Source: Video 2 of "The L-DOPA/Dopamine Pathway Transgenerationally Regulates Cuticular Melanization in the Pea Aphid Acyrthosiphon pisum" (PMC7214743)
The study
The authors inject adult wingless pea aphids (Acyrthosiphon pisum, red strain) with double-stranded RNA against tyrosine hydroxylase (TH), an enzyme that makes L-DOPA, the precursor of dopamine and cuticle pigment. Control mothers get dsRNA of a mouse gene (lta). The mothers had been moved at birth from broad bean (high L-DOPA) to white clover (low L-DOPA). The daughters, which are not injected themselves, are then examined.

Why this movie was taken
It is part of the monitoring of early cuticle tanning after a molt. Newly molted second-instar nymphs are filmed in colour through a stereomicroscope, with no fluorescent marker. Two nymphs lie side by side on a leaf, apparently one from each maternal treatment; the text does not say which side is which. "Q.MENU" is a camera overlay. No clock or scale bar is visible. "20X" may mean playback speed or magnification; this is not stated. The related figure mentions 3 h of monitoring, but the movie's exact time span is not given.

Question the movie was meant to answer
How does the colour of each nymph's cuticle behave over time after the molt, and how do the two nymphs compare?

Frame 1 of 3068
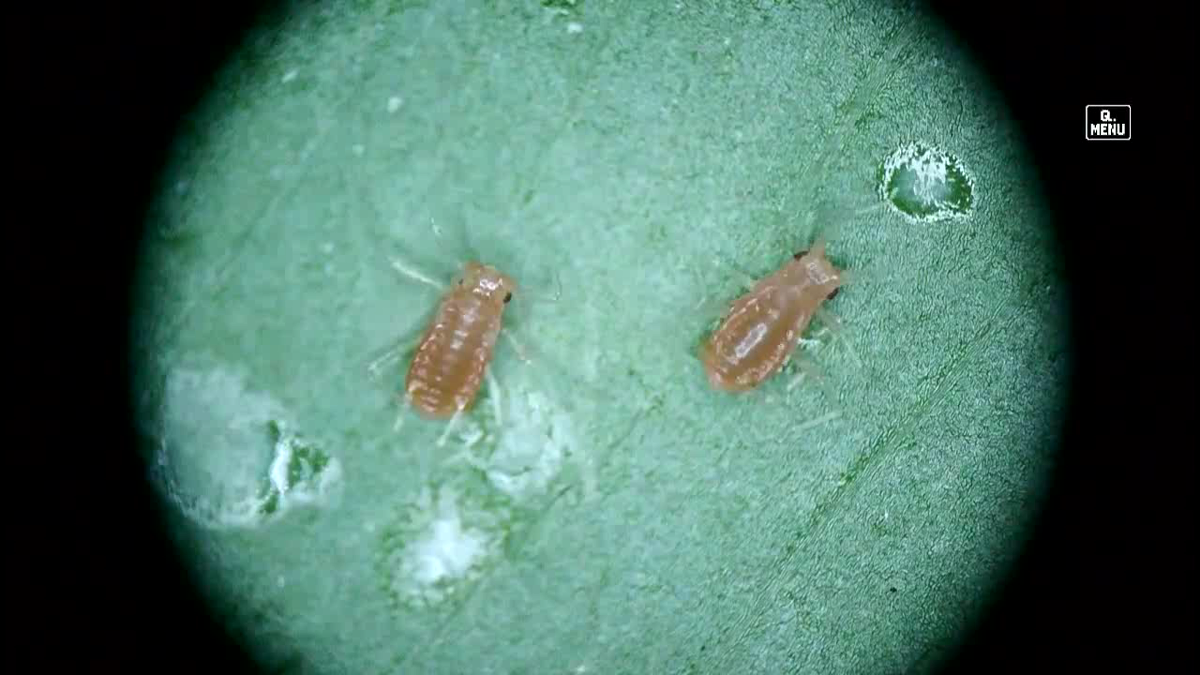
Two newly molted second-instar pea aphids are at the start of cuticle tanning, and both still look largely untanned. Their legs and antennae, which have little pigmented tissue inside, are pale and translucent. The head is also light, so the dark compound eyes stand out; their screening pigment lies within the eye, independent of cuticle tanning. The trunk's deeper tint probably comes mainly from carotenoids in underlying tissues, typical of red strains, showing through thin new cuticle, so the appendages and head should report tanning best.

In insects generally, the epidermis secretes a soft cuticle before ecdysis, then supplies it with catechols. TH converts tyrosine to L-DOPA, which is decarboxylated to dopamine; laccase oxidises dopamine and its acyl derivatives into quinones that crosslink cuticle proteins and form pigment. In aphids, the symbiont *Buchnera* helps supply the aromatic precursors.

The experiment asks whether silencing TH in a mother, on low-L-DOPA clover, slows tanning in her uninjected daughters. Because aphid embryos develop inside the mother, dsRNA or a catechol shortage could reach them. The two nymphs start similarly pale, with no clear difference attributable to treatment; which mother produced which is unknown, and they may not have molted simultaneously.

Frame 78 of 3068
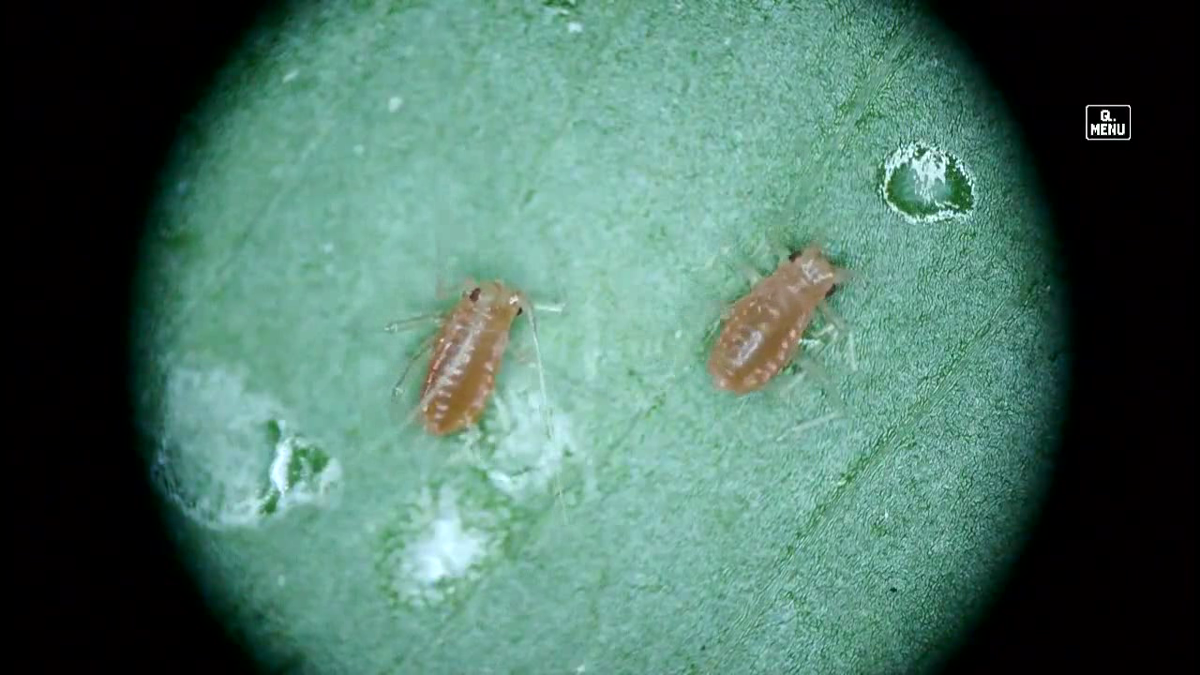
Both nymphs are awake and moving, but neither has visibly tanned. Their legs and antennae remain pale and their heads light, so catechol oxidation has not yet deposited enough pigment to show. The two still cannot be separated by treatment.

The clearest change is behavioural, and both take part. The left nymph eases backward through most of the interval, by about a tenth of a body length or slightly more, and soon shows both eyes. It lays one antenna back over its trunk early, swings the outer middle leg from a forward reach to a sideways brace, and finally sweeps the other antenna back beside its body. The right nymph waves its antennae widely, then late on abruptly rolls or swings its abdomen by about a tenth of a body length while its head stays close to where it was. Neither is therefore likely to be firmly anchored by its stylets; feeding aphids often hold their antennae back, but this posture alone does not show feeding.

Their pale legs already support movement. In other insects, hemolymph pressure and some cuticle hardened before ecdysis stiffen limbs before they darken, so pigment and stiffness need not rise together. Tints on the trunk vary with posture, making them weak evidence of tanning.

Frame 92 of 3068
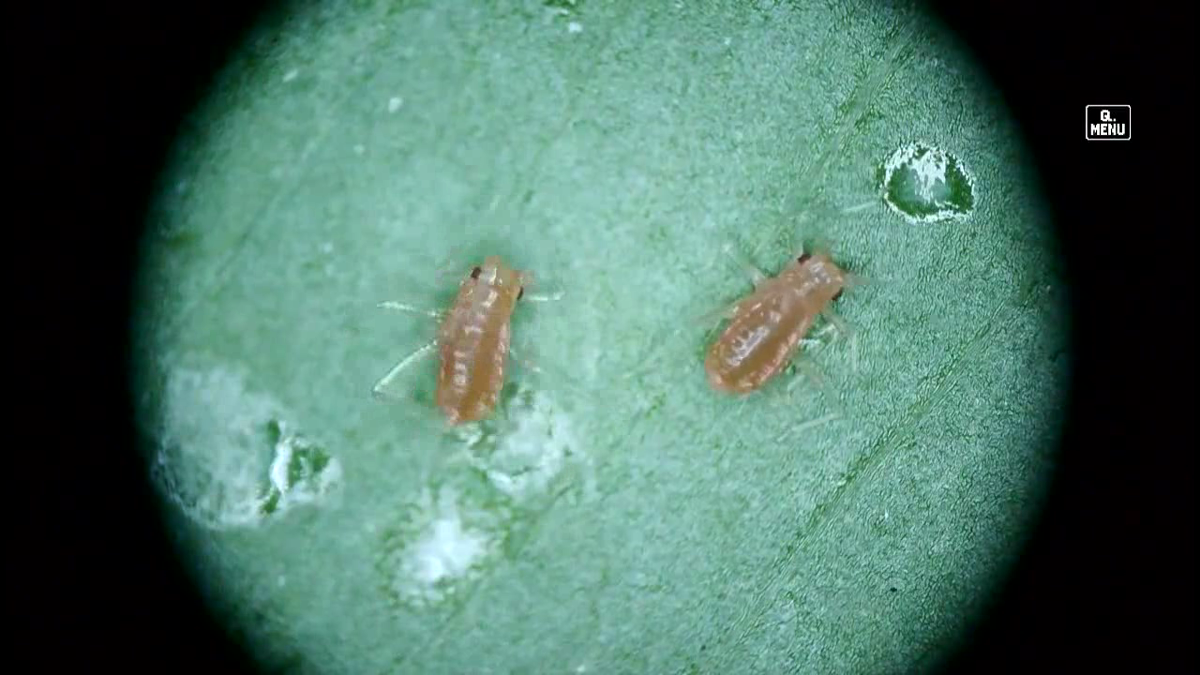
The left nymph steps forward and straightens, again without visible tanning. It holds still at first, one antenna trailing beside the body, then in a short burst moves its head and abdomen forward together, swings that antenna away and braces a hind leg out to the side. Moving the whole body, rather than pivoting around the mouthparts, strengthens the view that its stylets are not anchored in the leaf; it is probably exploring or adjusting its footing. The extended leg is still pale yet bears load, so its cuticle is already stiff enough for walking.

The right nymph keeps its abdomen almost in place while its head reaches slightly forward and an antenna extends ahead, so it is active too, but less mobile.

The left trunk now looks lighter. Tanning crosslinks are not undone within moments, so this reflects the changed body angle. Legs and heads remain pale in both, giving no treatment difference yet.

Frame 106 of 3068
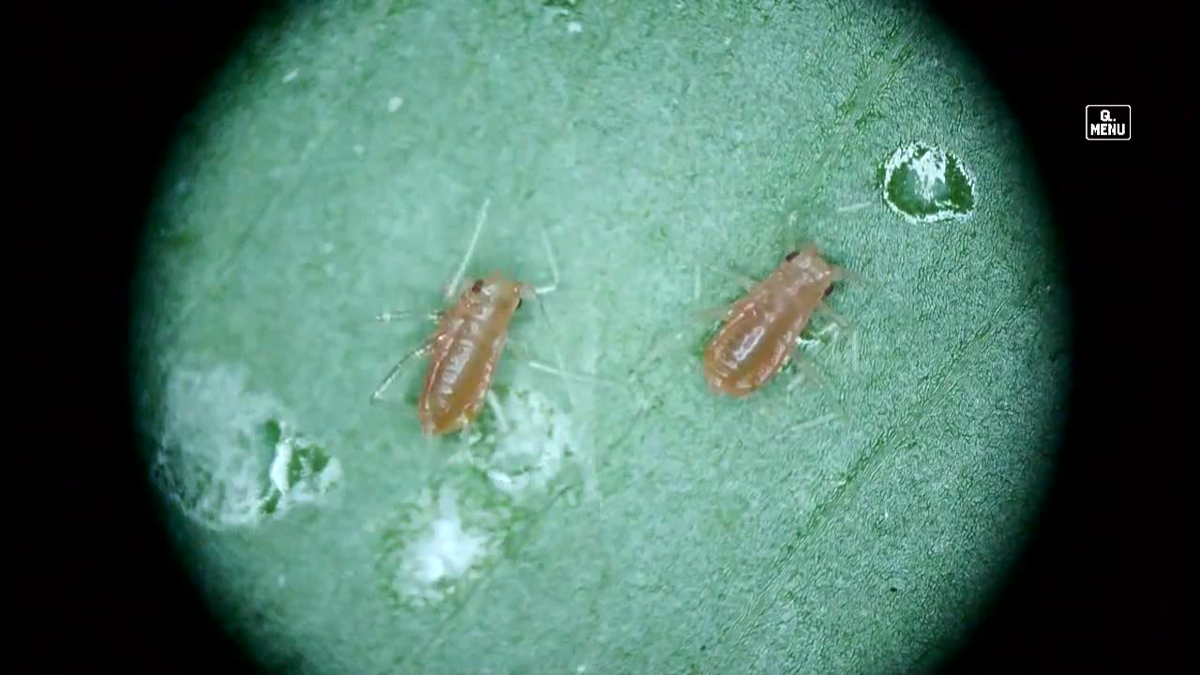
The left nymph settles into a wide stance with both forelegs set ahead of its head, steadying itself after the burst. It first backs up slightly and swings its abdomen sideways while the outer limbs reach out, then nearly stops. The slender limbs pointing forward are probably forelegs rather than antennae: the outer one emerges at the body edge just behind the eye, and the one facing the neighbour bends sharply at a knee. Its antennae are not clearly resolved at this point, so the posture says more about footing than about sensing. The abdomen travels farther than the head, so this turn alone cannot rule out shallow stylet contact, although the small backward shift still argues against firm anchoring.

The right nymph swings its head slightly toward its neighbour while its abdomen stays put, a bend made by the front of the body rather than a step.

Legs remain pale in both. The left trunk and one hind leg look a little darker, but this came with the turn and does not show new pigment. Tanning and any effect of maternal TH silencing remain unresolved.

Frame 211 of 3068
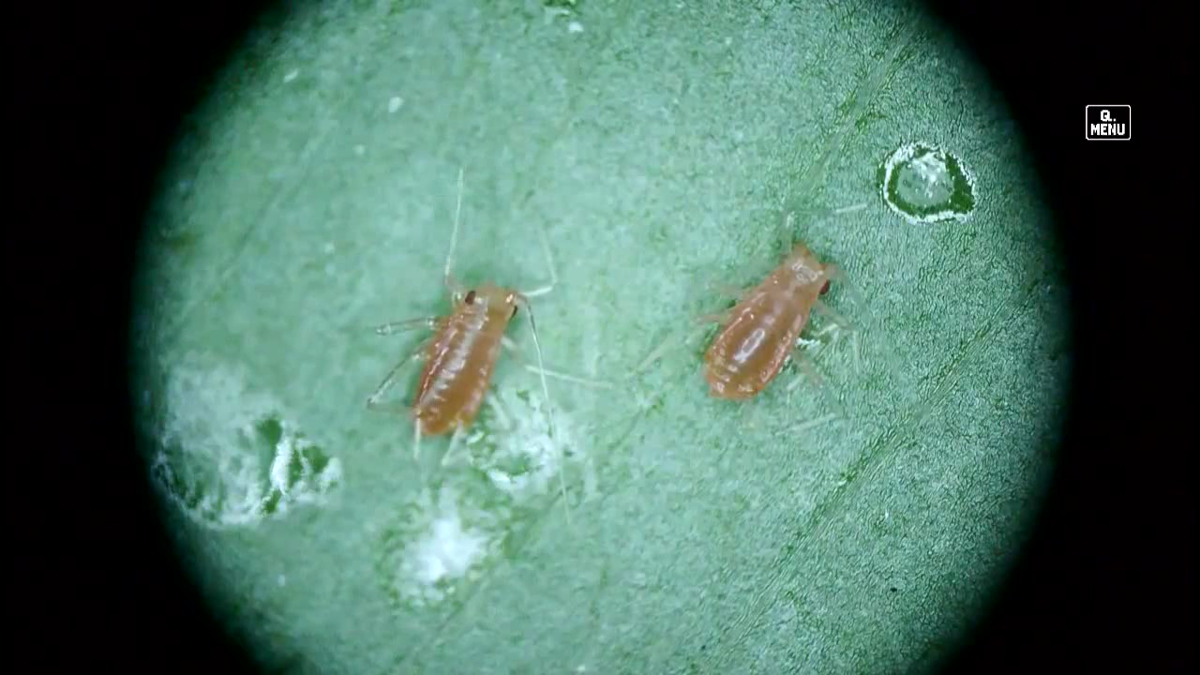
The left nymph has changed from moving to standing, and brings an antenna into a held-back posture. It eases back slightly early on, then its trunk and braced legs stay nearly in place while the antenna facing the neighbour swings back alongside the body as a long fine line. The outer foreleg's pale shaft drops from view and returns pointing ahead, ending the interval with a visible knee beside the eye; it is probably being lifted and reset. A quiet stance with an antenna held back would fit the start of probing, but the mouthparts are hidden, so stylet insertion remains a guess.

The two pale processes at the rear of its abdomen, hidden during the turn, come back into view. They sit as a pair on the abdomen in the same places as at the start of the movie, so they are probably cornicles, the tubes that release alarm secretion.

The right nymph keeps its position but rolls or turns its head, hiding one eye, and a hind leg comes into view.

Appendages stay pale in both, so quinone tanning has not visibly advanced and no treatment difference has emerged.

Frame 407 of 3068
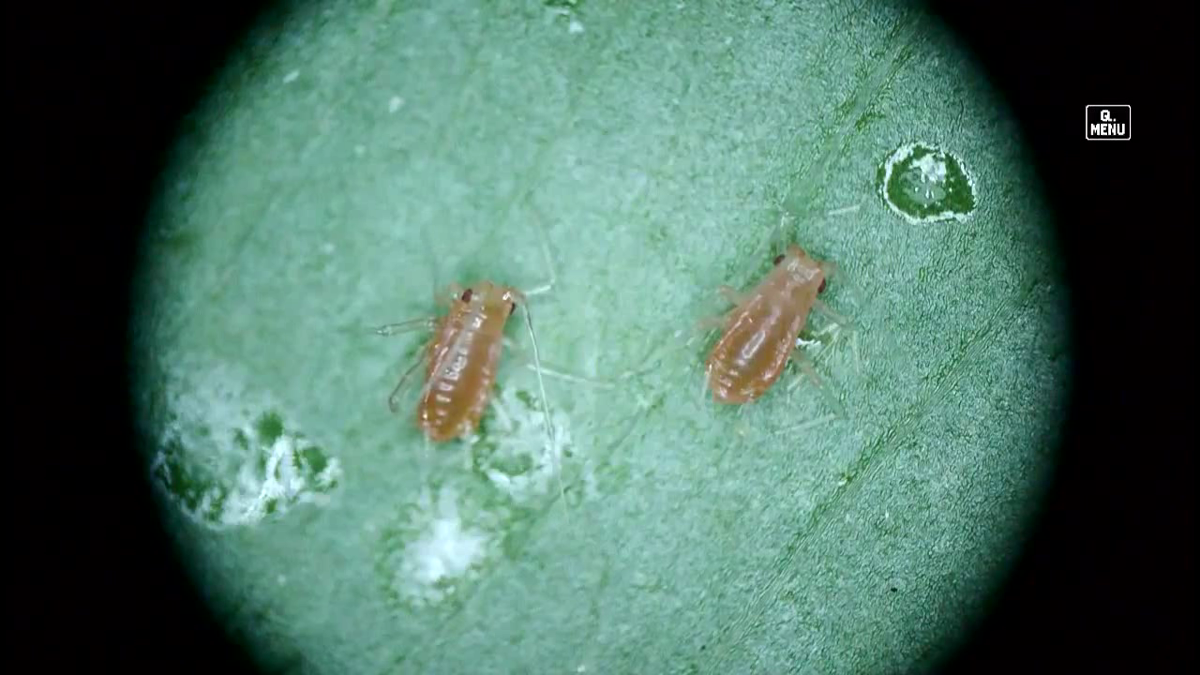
The left nymph stays planted and ends with both antennae held back, the posture most compatible with probing so far. One antenna trails beside the body, and the other becomes distinct as a straight pale line lying over the back. The outer foreleg's shaft drops from view, reappears ahead of the head with a clear knee, then fades again, so it is probably shifting while the other feet hold. About halfway, the abdomen swings slightly toward the neighbour and back by about a twentieth of a body length and the hind knee folds in. A resting aphid could look the same, and the mouthparts stay hidden.

The two pale processes at its rear fade with that swing, while bright spots remain at their roots. A small abdominal tilt would turn fixed cornicles out of view, so cornicles remain the best reading. No secretion droplet is visible. The right nymph stays in place and turns its head back, exposing both eyes, and one pale process comes into view at its rear.

The left nymph's bent hind knee looks slightly darker, but it also moved, and the neighbouring leg is still pale. Quinone tanning has not clearly advanced in either nymph, so this still says nothing about maternal TH silencing.

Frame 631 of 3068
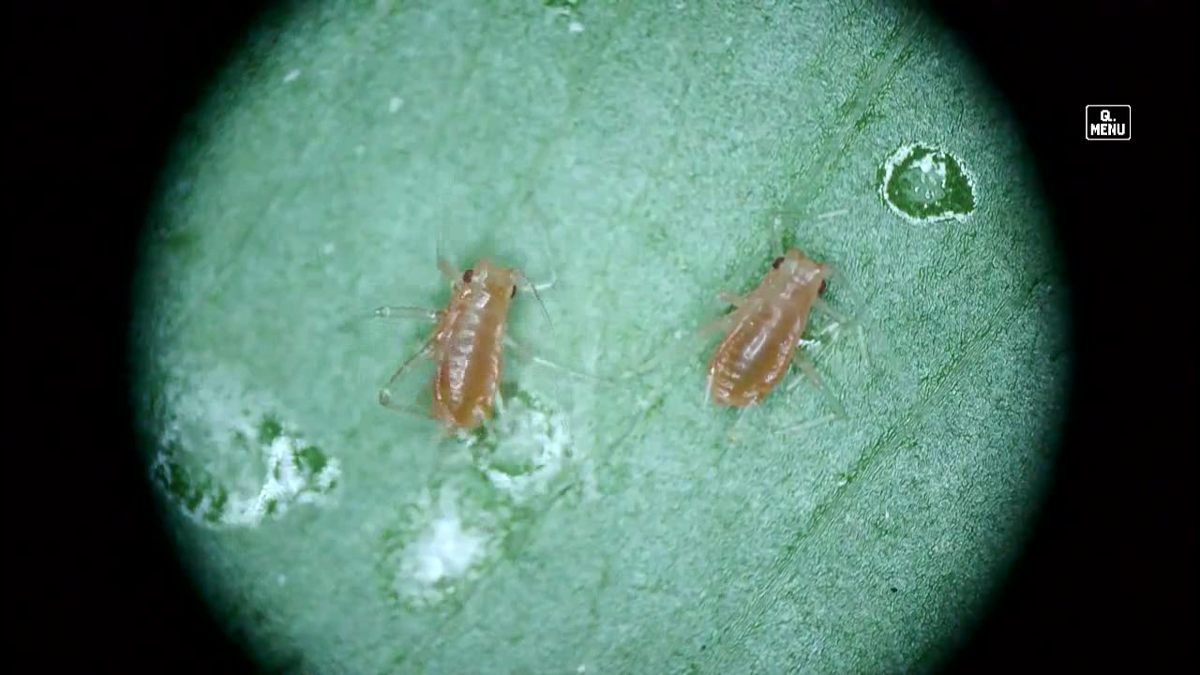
The left nymph holds its stance, both antennae back, for most of this interval, then abruptly rocks forward and straightens. Its head advances by roughly an eighth of a body length and its abdomen swings in behind it, while feet on the side facing its neighbour stay nearly in place. Leg muscles are therefore probably shifting the trunk over planted feet rather than starting a full walk. The trailing antenna leaves its resting line at the same time, and only its base stays distinct, probably because the rest is lifted or moving.

The forward head shift weakens the case for sustained feeding. The quiet phase could have been rest or a brief probe that ended, but the mouthparts remain hidden.

The bent hind knee greys gradually while the leg is nearly still, a possible first hint of pigment that posture alone does not explain. Much of the grey is lost as the leg opens, however, and the outer middle knee does not change, so this is not yet firm evidence of quinone tanning. The right nymph barely moves and its legs remain pale; no treatment difference can be claimed.

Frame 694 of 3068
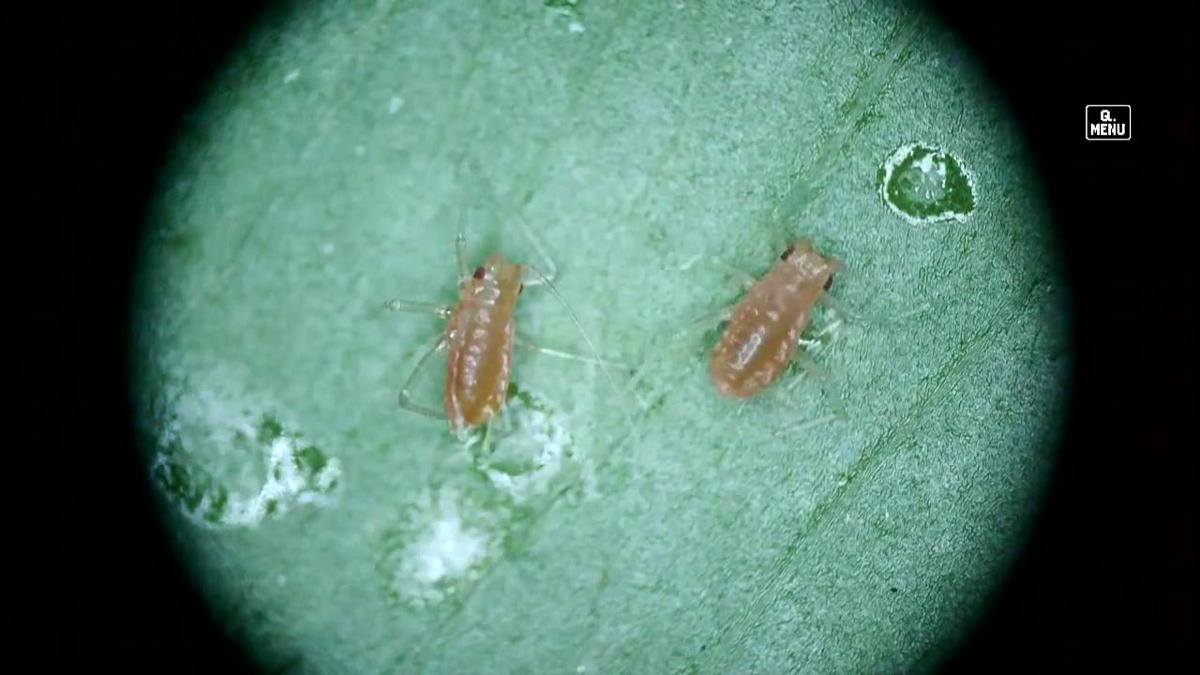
Both nymphs adjust posture without walking far, the right one now joining in. The left nymph swings its abdomen sideways early and shifts its feet slightly, then steadies its trunk while the antenna facing its neighbour gradually becomes distinct again and trails beside the body. The elbowed limb beside it resolves separately, supporting its identification as a foreleg. This repeats the earlier sequence of a body adjustment followed by quiet standing, consistent with repositioning and then resting or testing the leaf, though the mouthparts remain hidden.

The right nymph holds still, then abruptly moves head and abdomen forward by a small fraction of a body length. Its abdomen looks rounder, the pale process beside it disappears, and a slender appendage appears toward its neighbour. It is probably tilting its trunk, perhaps raising the abdomen. Moving its whole body makes firm stylet anchoring less likely at that moment.

Its trunk surface looks more even, but this came with the sudden movement; tanning would develop gradually. Appendages remain pale in both, leaving no treatment difference.

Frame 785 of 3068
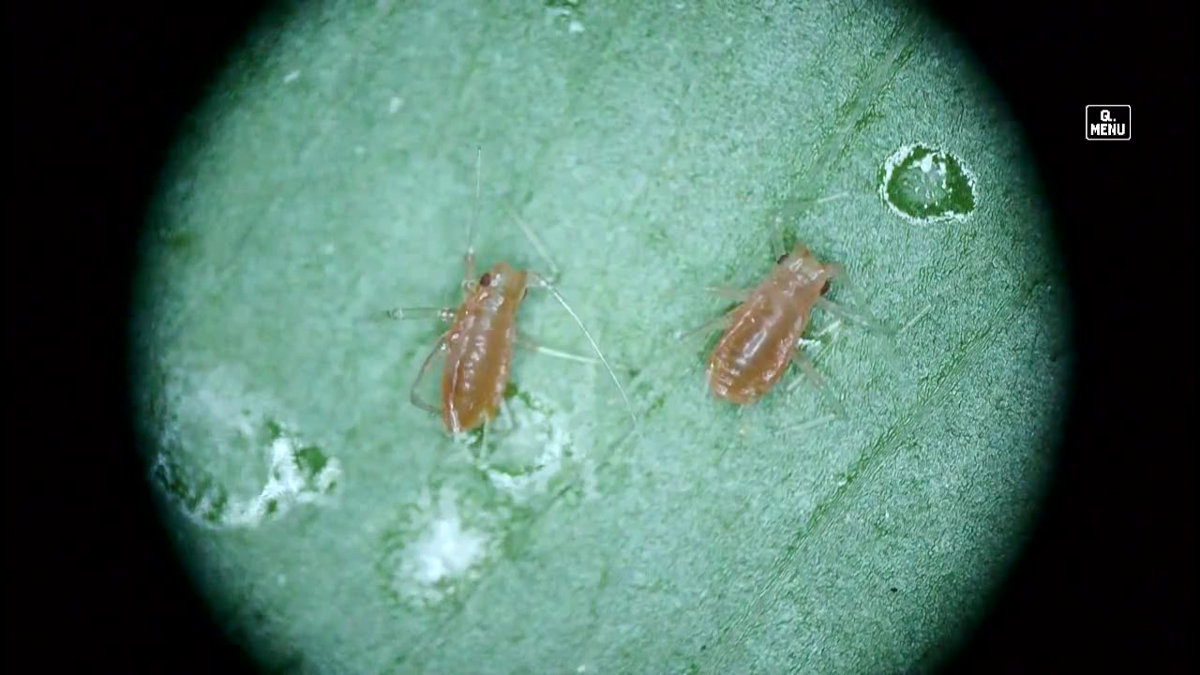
Both nymphs settle into quieter stances after their last adjustments. The left nymph eases its head slightly back over mostly planted feet. Its antenna facing the neighbour stays swept back and sharpens into one continuous line. The limb pointing straight ahead on the other side is probably the outer foreleg: a stout, glassy femur ends in a knee near the head, and a finer shaft continues forward from it. Standing with an antenna back and the forelegs set ahead fits rest or a pause before probing, but the mouthparts remain hidden.

The right nymph probably lowers its abdomen again. Its trunk lengthens slightly and segmental relief returns, supporting the earlier reading that its rounder, smoother look was a tilt. The slender appendage reaching toward its neighbour disappears early, as a thin process appears ahead of the head; this could be one antenna swinging forward, though the swing itself is not resolved.

The left nymph's bent hind leg looks slightly browner, but its knee also moved inward, so posture may account for it. The other appendages remain pale, so quinone tanning has not clearly advanced and no treatment difference has emerged.

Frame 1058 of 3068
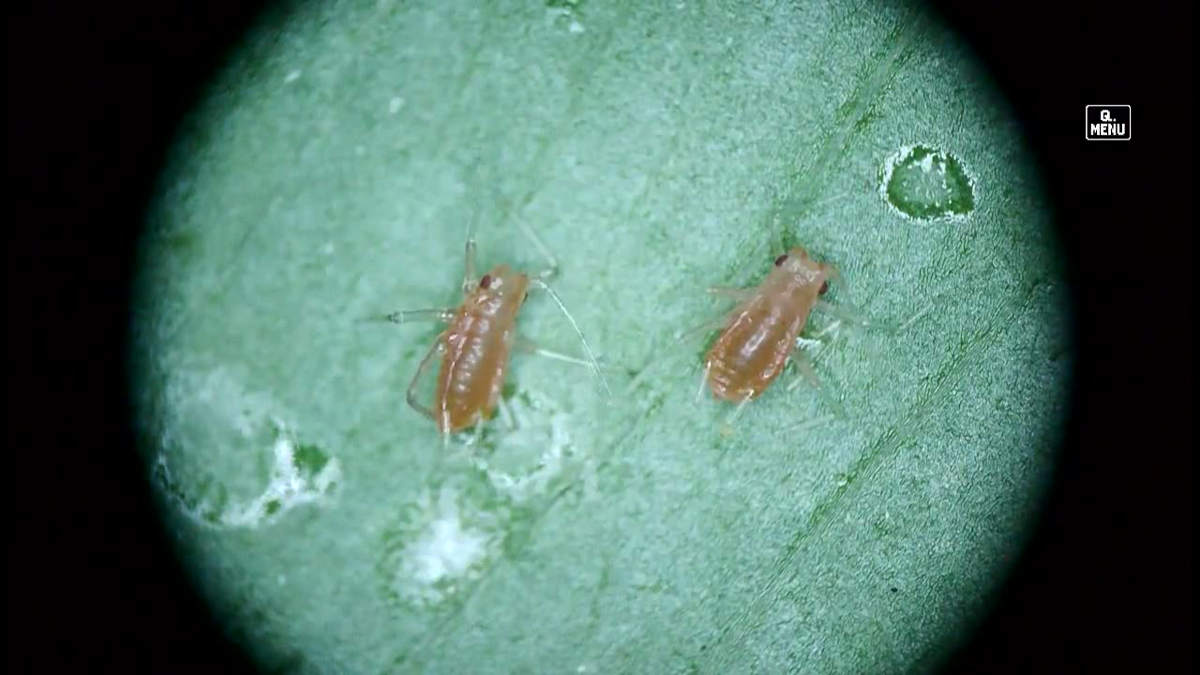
The left nymph's outer middle knee darkens while that leg is held still, the first good sign of quinone tanning. Silvery at the start, the knee becomes a dark spot late in the interval, about a third darker than the leaf where it had been about a fifth to a quarter darker. Posture cannot easily explain this, because the leg hardly moves. The femur stays translucent, so pigment is probably appearing first around the joint. The hind knee does not deepen as steadily, and the visible hind leg of the right nymph stays pale; which mother each came from remains unknown.

The left nymph keeps its feet and head almost fixed for most of the interval, which fits resting or probing better than its earlier forward rocks did. Late on, its abdomen swings slightly away from its neighbour and the bent hind leg opens at the knee. A pivot around a still head would be compatible with shallow stylet contact, but the mouthparts stay hidden. Its swept-back antenna shifts inward and looks shorter late on, probably because its tip lifts, while the outer foreleg's far end fades and returns ahead of the head.

The right nymph also stays in place, and by the end two pale processes show at its rear, probably cornicles exposed by a slight abdominal tilt.

